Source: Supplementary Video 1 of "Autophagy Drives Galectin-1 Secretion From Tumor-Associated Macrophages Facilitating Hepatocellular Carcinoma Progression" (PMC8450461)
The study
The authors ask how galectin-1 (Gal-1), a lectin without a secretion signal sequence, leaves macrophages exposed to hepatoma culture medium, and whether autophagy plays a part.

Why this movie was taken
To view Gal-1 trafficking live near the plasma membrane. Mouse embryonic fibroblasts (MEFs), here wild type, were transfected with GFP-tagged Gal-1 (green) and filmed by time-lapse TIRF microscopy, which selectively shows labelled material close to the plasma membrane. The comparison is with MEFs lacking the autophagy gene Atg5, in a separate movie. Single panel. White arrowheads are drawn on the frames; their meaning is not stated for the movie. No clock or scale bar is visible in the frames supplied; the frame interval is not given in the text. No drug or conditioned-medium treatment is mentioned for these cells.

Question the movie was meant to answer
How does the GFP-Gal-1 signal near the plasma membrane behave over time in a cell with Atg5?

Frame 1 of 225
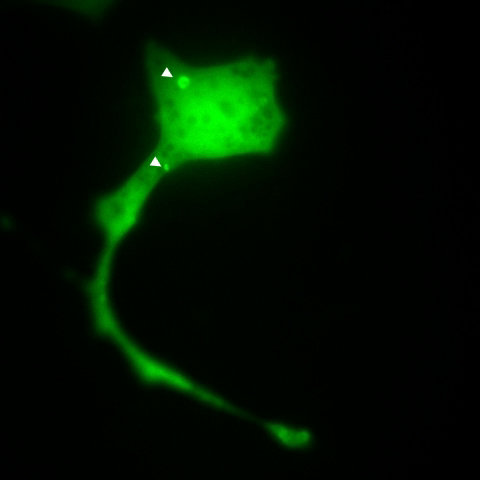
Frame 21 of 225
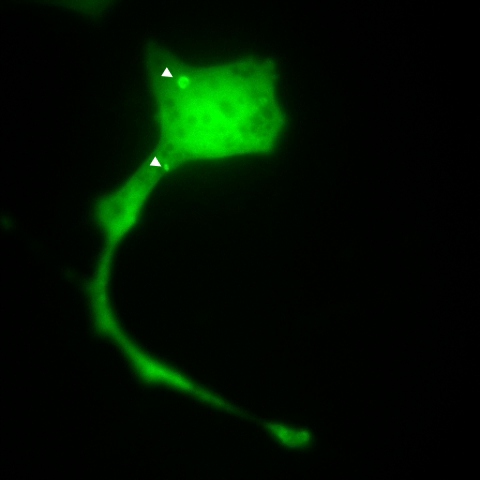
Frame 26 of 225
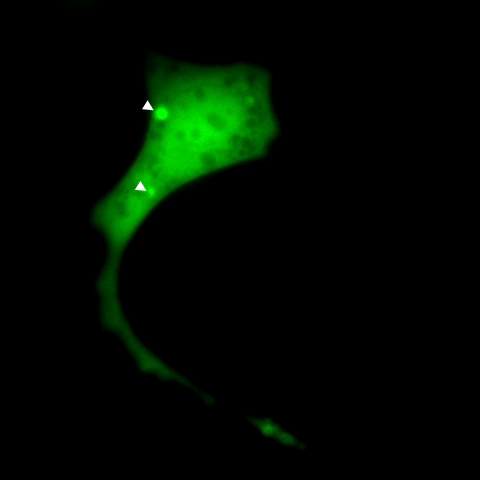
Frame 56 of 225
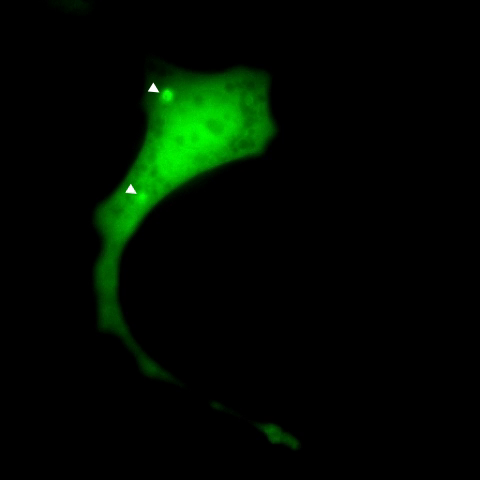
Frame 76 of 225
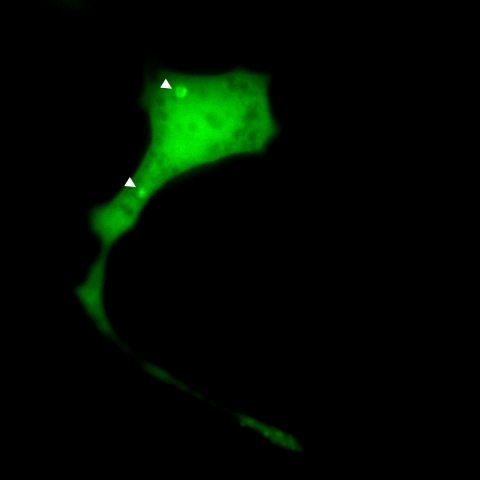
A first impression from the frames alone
Gal-1 coats one large compartment while neighbouring vacuoles of similar size stay bare. Seen: the large body has a bright rim or crescent at most time points, while many rounded dark vacuoles exclude GFP-Gal-1 and have no visible rim. The interior of the body is not clearly darker than the surrounding cytosol, unlike those vacuoles. Inference: Gal-1 recognises something particular to this compartment and may also be inside it. One possibility is sugars exposed by local membrane rupture, known to recruit galectins to damaged endolysosomes. Selective loading of a secretory carrier is another. Capture of cytosol during autophagosome closure would predict a filled lumen rather than an enriched rim.

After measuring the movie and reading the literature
Bright galectin-1 body looks filled, not coated
In one mouse fibroblast carrying glowing galectin-1, a round body glows more than its surroundings while nearby dark bubbles do not, but it looks filled rather than rimmed, and one cell lacking the autophagy gene Atg5 has a similar body.

Galectins bind sugars that normally face the inside of endosomes and lysosomes, so a galectin that lights up one compartment and ignores others can report a broken membrane. The first reader proposed this for a large body in a wild-type fibroblast expressing GFP-Gal-1. The tests that would prove it (lysosome markers, a sugar-binding mutant, free GFP, optical sections) cannot be run on these movies, so the cause remains open.

The claimed rim is not supported. In all seven time points the body is nearly as bright at its centre as anywhere (centre/peak 0.92-1.00), five of them free of saturation, with crescent-like patches in some. A hollow shell blurred by the optics fits as well, or slightly better in three stills, so 'filled' is an appearance and 'coats' is unproven.

The contrast with the vacuoles is real but rests on one cell and seven stills. The body is 1.3 to 2.1 times brighter than its surround. With nuclear spots removed, 3 of 59 repeated vacuole observations have weak rims above 0.10, none above 0.14, against 0.34-1.13 for the body. Artificial coats were recovered in 57 of 59. Most vacuoles are smaller than the body. It is not the only enriched object: the second marked spot and a faint unmarked body are enriched too. After still 5 a 51-pixel jump makes identity uncertain.

The other movie shows one similar body in the one Atg5-/- cell, in 9 of 9 stills, while 0 of 52 vacuole observations have rims above 0.10. Weak coats could be missed there: 35% coats were recovered in 32 of 52. A body of this appearance therefore can occur without Atg5, which weakens, but with one cell cannot exclude, the autophagosome reading.

The paper circles these bodies in Figure 2H, in both genotypes, and describes movement only. I found no TIRF protocol. Its schematic draws Gal-1 filling a carrier.

Gal-1 recruitment to damaged lysosomes is known. The nearest paper opened, PMC12128658, shows galectin-3 on small lysosome remnants beside galectin-negative swollen vacuoles in chloroquine-treated MEFs. What is left is a live example with Gal-1 and no damage treatment mentioned. I put a damaged endolysosome at about 35% and an over-expression inclusion at about 30%. This is a modest new case of a known kind, useful chiefly as a caution about the Atg5-/- control.

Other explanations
1. Over-expression inclusion/aggregate (about 30%). For: filled, lobed, persistent, present in 1 of 1 Atg5-/- cell, bright cytosolic GFP. Against: no free-GFP control; roundness also suits a vesicle.
2. Autophagosome/amphisome carrier, the authors' reading (about 12%). For: Gal-1 with LC3 and inside double membranes in MCM-treated macrophages. Against: similar body in the one Atg5-/- cell. Similar looks do not prove the same structure, and Atg5-independent autophagy is not excluded.
3. Internalised GFP-Gal-1 or engulfed cell fragment (about 12%). For: filled interior. Against: no direct evidence; GFP dims in acid compartments.
4. Optical: thick blob, bleb or depth effect (about 11%). For: nuclear detail suggests the image is not a thin evanescent section (inference); contrast varies. Against: round outline in all 7 stills, contrast up to about 2.
5. Saturation producing the filled look: excluded for WT stills 1 and 4-7, possible for 2-3.
6. Blurred hollow coat (structure, compatible with several causes): not excluded.

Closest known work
Nearest: PMC12128658 (opened at passages). Same: MEFs, galectin marks some small structures while swollen vacuoles beside them are negative. Differs: galectin-3, chloroquine, fixed cells with markers; its galectin-3 was resolved as a ring around small puncta.
PMC8523161 (opened at passages): Gal-1 recruited to GPN- or LLOMe-damaged lysosomes. Same: Gal-1. Differs: deliberate damage, no bare-neighbour comparison seen in the passages.
PMC7931364 (review, opened at passages): galectin-1 accumulates on GPN-damaged lysosomes but not on hypertonically damaged endosomes; transfection reagents recruit galectin-3, -4, -8, -9.
PMC5401879 (opened, no match for galectin-1).
PMC13542199 (not opened, abstract only): galectin-3 condensates after lysosomal damage, independent of secretory autophagy.
PMC8450461 (source, opened).
Left as new: only the live view of GFP-Gal-1 enriched in a filled-looking body beside bare vacuoles in cells with no damage treatment mentioned, one cell of each genotype.

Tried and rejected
Shape fits with free blur could not separate filled from hollow. Blur estimates disagreed (smallest spots sigma about 2-2.9 px at best; edges 0.6-0.8 px), so no point-spread function was fixed. First radial profiles were mis-centred by arrowheads in some stills, replaced in a check. First rim test: WT 0 of 69 above 0.15, but injected shells were found in only 50 of 69; Atg5-/- 4 of 56 above 0.15 and injected shells in only 17 of 56, so it was too insensitive there, and it counted probable nucleoli and spurious dark spots by the bright body and arrowhead. It was replaced by a check, which removes both and uses a 0.10 cut-off and a different surround; under it 3 of 59 WT observations exceed 0.10. A bright-blob census was swamped by edges. Brightness change over time was not interpreted because shape and display level change, notably at frame 26.

